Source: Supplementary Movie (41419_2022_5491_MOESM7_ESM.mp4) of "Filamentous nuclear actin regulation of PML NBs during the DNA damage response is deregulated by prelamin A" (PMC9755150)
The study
The authors use cultured human osteosarcoma cells (U2OS) to study actin inside the nucleus, its relation to DNA repair and to PML (promyelocytic leukaemia) nuclear bodies, and how changes to the nuclear envelope affect both.

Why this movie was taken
It appears to be the live imaging that accompanies the description of nuclear actin and PML. Green is nuclear actin, most likely the GFP-tagged actin chromobody with a nuclear localisation sequence (GFP-nAC); red is PML, most likely the co-expressed mCherry-PML fusion protein. Single panel, two colours merged on black, 31 frames. No DNA-damaging treatment is stated for this movie. The caption does not say whether the frames are a time series or another kind of image series; the text mentions timelapse microscopy of these two markers, so a time series is likely. Frame interval, total duration and scale are not given, and no clock or scale bar is visible in the frames supplied.

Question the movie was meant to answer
How are the PML and nuclear actin signals arranged relative to each other, and does PML change position relative to the actin during the recording?

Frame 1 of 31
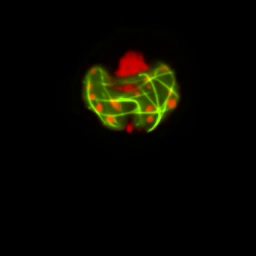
The subject is one human osteosarcoma nucleus in which two systems share space: actin and PML nuclear bodies. Nuclear actin is normally mostly monomers and short polymers, with long filaments forming in other work after DNA damage or, briefly, after serum stimulation (PMC4577826). PML protein assembles into SUMO-dependent condensates that concentrate repair and transcription regulators and usually move little, hemmed in by chromatin. The recording asks whether filaments position or move these bodies.

Here the actin is already heavily polymerised: the chromobody marks long, thick bundles that cross the nucleus, meet at bright junctions and curve along its edge, over a weaker diffuse pool. A similar chromobody stays diffuse in untreated fibrosarcoma cells (PMC12727941), so this nucleus is unusual, and the probe or the expressed PML may contribute. The nucleus is deeply indented, and bundles following its margin could be bracing or bending the envelope, though a pre-existing lobed shape could equally guide them. A dark pocket inside the hooked bundle is possibly a nucleolus.

About a dozen compact PML bodies lie on or beside bundles, several near junctions, although overlap in one image does not prove binding. A large PML mass fills the indentation, and a smaller one sits in the opposite notch. Both lack chromobody signal, and the very faint chromobody rim of the cell closes around the large one, so they are probably cytoplasmic PML aggregates, perhaps pressed against the envelope.

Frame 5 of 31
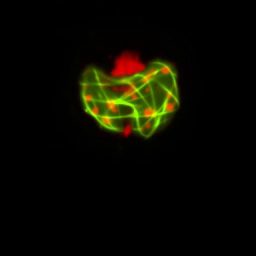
The nucleus spreads while its actin scaffold holds its overall layout and most PML bodies keep their places within it. Its projected area grows by about a sixth, much of it in the first step, so the cell is probably flattening; part of the gain could be a changed optical section. The hooked bundle still encloses its dark pocket, and its apex has broadened into a wedge from which oblique strands fan toward the junction below the indentation, strengthening over successive frames. That suggests bundles being joined or zipped together, probably by crosslinkers, although strands tilting into focus would look similar.

The PML bodies beside the hook and along the lower margin shift little relative to nearby bundles, as expected if actin or the surrounding chromatin confines them. Near the indentation, PML signal has become drawn out along a bundle, hinting at deformation or neighbouring bodies aligning, but not proving transport.

In the lobe left of the indentation, two PML bodies fade abruptly in the latest frame as the actin at that margin also dims. Both changing together favours nuclear tilt or a focus shift over PML disassembly. The loop at the lower tip comes and goes, so it is not clear new polymerisation.

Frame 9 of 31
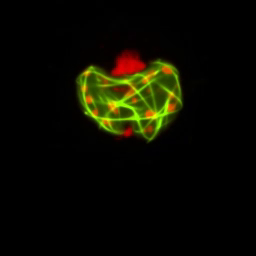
The actin scaffold rearranges mainly in the lobe left of the indentation, while its central junctions and associated PML bodies keep their arrangement. A long oblique bundle and the outer end of a cross-strand are lost there, as actin strengthens along the margin and caps the lobe. Filaments may be detaching and bundling against the envelope, but a changed optical section could contribute: the PML bodies that faded earlier return at this margin, supporting a tilt or focus shift rather than disassembly.

The nucleus also keeps spreading, its projected area growing by nearly a tenth more at its sides and lower tip. Lower bundles and PML bodies move outward together, as in a connected nuclear interior, while the faint cytoplasmic haze close around the nucleus weakens, consistent with a cell becoming thinner as it flattens. The small PML body beside the hook moves only very slightly relative to the crossing below the indentation and then stays put, a shift too small to separate from the general stretching. PML at the centre therefore shows no directed transport. The lower loop opens and closes again, so it shows no net growth.

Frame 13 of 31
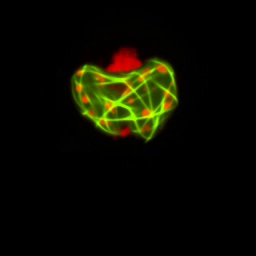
The actin scaffold now holds a nearly steady nuclear outline, while one strand within it strengthens gradually. A faint curved strand beside the hook brightens over the whole interval into a firm bundle joining its apex to the lower transverse bundle, enclosing the dark pocket more completely. This progressive gain fits filaments being added to or gathered into the strand better than a single focus jump, although slow tilting remains possible.

In the last frame alone, the strong bundle along the left lobe's margin thins and splits into fainter strands, as the nucleus drifts slightly sideways. Part of the nucleus tilting through the focal plane could produce so abrupt a change, and release of filaments from the margin is a weaker possibility. The two actin changes therefore need not be linked, because the strand beside the hook was already strengthening before the margin dimmed.

The marginal PML bodies remain in nearly the same row as their bundle dims, and the upper two now lie just outside it rather than on it. Such a shift in depth would change their overlap without PML moving along the bundle; chromatin probably helps hold them. Elsewhere, PML bodies at the central and right-hand junctions keep their actin neighbours as the whole nucleus shifts.

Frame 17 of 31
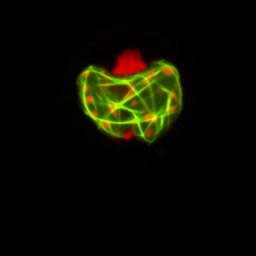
The bundle along the left lobe's margin is back almost at once, so its thinning was a brief flicker rather than lost polymer. Within one frame the separate strands again read as a smooth bundle near its former strength, which then persists and runs from the lobe's tip into the lower transverse bundle. So quick a loss and recovery fits the lobe tilting through focus better than filaments being released and rebuilt.

The limb that had closed the hook behaves differently: it straightens and weakens step by step to a thinner strand, so the firm closure noted earlier was short-lived. Filaments may be leaving or sliding out of that bundle, although slow tilting could also thin it.

At the opposite margin, an oblique strand loses its outer end and the corner there rounds off; the lower tip also becomes blunter. Those bundles were perhaps holding the envelope out, though focus may contribute.

The marginal PML bodies keep their order. The restored bundle overlaps the upper two but passes outside the lower ones, so their overlap changes while the row stays together. PML at the central junctions keeps its actin neighbours as the nucleus drifts, and its projected area hardly changes.

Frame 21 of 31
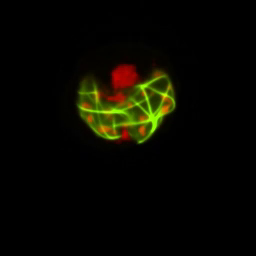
The cell begins to pull in and the nucleus loses its spread shape, slowly and then sharply. Its projected area falls by about a quarter, mostly in the last frame, as the faint cytoplasmic haze brightens into a distinct rim around it. In other work the nucleus flattens as a cell spreads and rounds when the cell retracts (PMC8730821); a thicker, tilting nucleus would also bring a different level of its actin cage into focus.

At first the bundle along the left lobe's margin and the one lining the indentation fade, with the upper two marginal PML bodies nearly vanishing together as they did earlier, again a sign of tilt. A strand firms up from the hook's apex to that margin. Then, within one frame, the crossing and hook give way to long transverse bundles and a bright hub at the right. This layout resembles the first frame, when the nucleus had almost the same area, so the cage probably persisted. Rapid remodelling cannot be excluded.

PML previously dim beneath the indentation's bundles now stands out in a deeper cleft free of actin, suggesting that the envelope folds inward. That PML is probably cytoplasmic.

Other PML bodies along both sides and the lower lobes keep roughly their relative order. One that overlapped the right-hand junction now appears beside the hub, consistent with loose association, though projection could separate them.

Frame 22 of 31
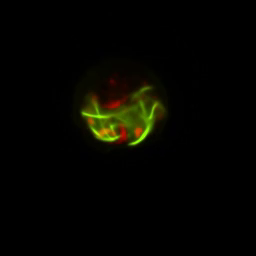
The cell rounds up, and its nucleus changes shape and level with it. Within one frame the faint cytoplasmic haze contracts into a smaller, brighter, nearly circular outline, with about a fifth less area, and the nuclear section loses about a third. A focus shift alone would not readily make the cytoplasm both smaller and brighter; a cell drawing in and becoming thicker would. Nothing here reports the trigger, which could be detachment, light damage or another stress.

The right-hand hub and most struts of the right lobe disappear or blur, the centre looks hazy, and the large PML mass in the indentation almost vanishes. Nuclear chromobody and PML signals in this section both fall by nearly half, so rounding has probably carried material out of focus; filament disassembly would not by itself remove a PML mass.

The actin that stays sharp mostly follows the lower margins as two smooth arcs, one on each side of the opposite notch, which suggests bundles lying against the curved envelope. PML in that notch looks longer and remains largely free of actin, while a thin PML crescent lies along the floor of the indentation; both fit cytoplasmic material in envelope folds.

The lower PML bodies keep their places beside these arcs, while those in the right lobe fade with their actin neighbours, so dispersal need not be invoked.

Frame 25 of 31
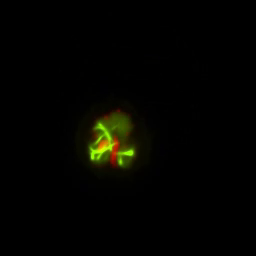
The cell finishes most of its retraction toward the side with the PML notch, and the nucleus becomes compact and turns a different side to view, carrying its actin cage and PML with it. The nuclear section narrows by about two-fifths, mostly in one frame. The cell outline shrinks more modestly and its centre moves by more than a third of its new diameter, while the haze around the nucleus is brighter than before, as in a rounder, thicker cell. The two markers fade together over this interval, so part of the nucleus has probably left the focal plane.

The lower arcs stay sharp as they become short struts, some with bright knobs, as expected if bundles are seen partly end-on. This favours rotation, though filaments sliding or bundling together under compression is possible.

The PML body in the left lobe stays enclosed by struts, while the one beside the right arc fades. PML in the notch lengthens into a strip between the two lower lobes, supporting an envelope fold holding cytoplasmic PML. The upper lobe keeps mainly diffuse actin, with small PML spots along its edge, so polymer is unevenly distributed.

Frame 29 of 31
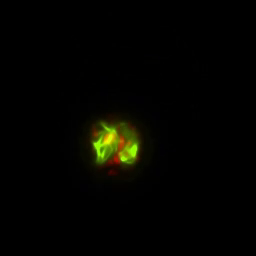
The cell has largely stopped rounding, since its outline hardly changes, while the nucleus inside it keeps turning with the actin cage and PML largely moving together. The nuclear width stays constant as the upper lobe of diffuse actin first lingers and then shrinks over successive frames, as expected if it tips away from view. The right lower lobe changes mostly in one frame: its two struts become a cage with broad bright nodes around faint PML. Bundles seen end-on would give such nodes, though contraction or crosslinking could also gather filaments there.

In the left lobe, struts draw toward a shared marginal node, yet the large PML body remains between them. Its overlap with actin rises abruptly, increases a little further and then persists; this may be superposition rather than recruitment.

The PML strip in the fold separates into an upper part and a compact clump at the notch mouth, with fainter PML appearing beyond the nucleus, further supporting a cytoplasmic pool. Chromobody signal remains many times stronger in the nucleus than in the haze around it, which no longer brightens, so there is no sign of gross envelope breakdown.

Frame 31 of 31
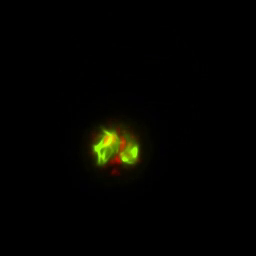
The nucleus ends the recording still compacting slightly, with the actin cage and PML keeping their mutual arrangement. The diffuse-actin lobe fades and shortens over both steps, while the oblique strand capping the left lobe loses its outer end, consistent with continued tipping away from view or retraction. Below it, the marginal node and its upper strut merge into a thicker band reaching the large PML body. Crosslinking could gather these bundles, but foreshortening would bring them together too.

That PML body stays in place beneath the cap, and faint PML remains between the two bright nodes of the right lobe. PML in the fold also persists, while the patch outside the left lobe dims, probably as it leaves focus.

Overall, PML bodies mostly lie beside actin and move with the nucleus. The movie shows little clear PML travel along filaments, and shared confinement by chromatin could explain their coordinated motion without direct binding. If the series is not a time-lapse, even the apparent turning and compaction need another explanation.

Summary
Nuclear actin in this U2OS cell forms a cage of long bundles that cross the nucleus and follow its envelope, while PML bodies sit in the spaces and beside the bundles. From frame 1 to about frame 17 the nucleus spreads, its projected area growing by nearly a third, and most PML bodies keep their order. Some strands change gradually, such as the limb that closes and reopens the hook in frames 9–17. Other changes, such as the marginal bundle that thins at frame 13 and returns at frame 14, are brief and fit tilting through focus. From frame 19 the nucleus shrinks, and in frames 21–24 the cell rounds up: its faint outline contracts to roughly half its area, brightens and shifts toward the notched side. At frame 21 the right-hand hub and struts closely resemble frame 1, when nuclear area was almost the same, so the cage probably persisted. By frame 24 the nuclear section is less than a third of its maximum, and both markers have lost about three-quarters of their signal in it, probably because much of the nucleus left focus. Afterwards the cell outline is nearly stable while the nucleus turns, ending with two actin-rich lobes flanking PML in a cleft. Chromobody signal stays largely nuclear. What triggers rounding is not reported, and the frame interval is unknown, so no rates can be given.

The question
The movie answers this partly. Discrete PML bodies mostly lie beside or overlapping actin bundles, often near junctions (frames 1, 9 and 21), while the large PML masses lie in actin-free indentations. Most bodies move with the nucleus. Relative displacement is very small: the body beside the hook barely moves relative to the nearby crossing, and the left marginal bundle changes its overlap with the PML row in frames 13–17 without carrying it along. No sustained PML travel along a filament is clear. After frame 22 individual bodies cannot be followed reliably, and the increased overlap in the left lobe (frames 26–31) may be superposition. A single view cannot establish binding.

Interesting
First, PML-rich masses occupy the nuclear indentations throughout most of the recording. The cell's faint outline closes around the large mass (frames 1, 21 and 22), so it is probably a cytoplasmic aggregate lodged in an envelope fold, or pressing on it. I am fairly confident it lies outside the nucleus, but unsure it causes the shape. Lamin and DNA labelling in three dimensions, with PML expression varied, would test this.

Second, the nucleus spreads and later collapses with its cell, while actin bundles end or bend at corners of the nuclear outline (frames 1, 9 and 21). The cage could brace or deform the envelope, but it did not prevent the collapse, and a lobed envelope could equally guide the bundles. Confidence in bracing is low. Cutting single bundles by laser, or expressing nuclear-targeted non-polymerisable actin, should relax the corners if they bear load; a membrane label would show whether cell rounding drives the nuclear change.

Third, the hub and strut pattern returns after apparent loss, suggesting a stable, crosslinked cage, possibly favoured by the probe. Confidence is moderate. Photobleaching of tagged actin and fast volumetric imaging would separate stability from turnover, with phalloidin staining of chromobody-free cells as a control.

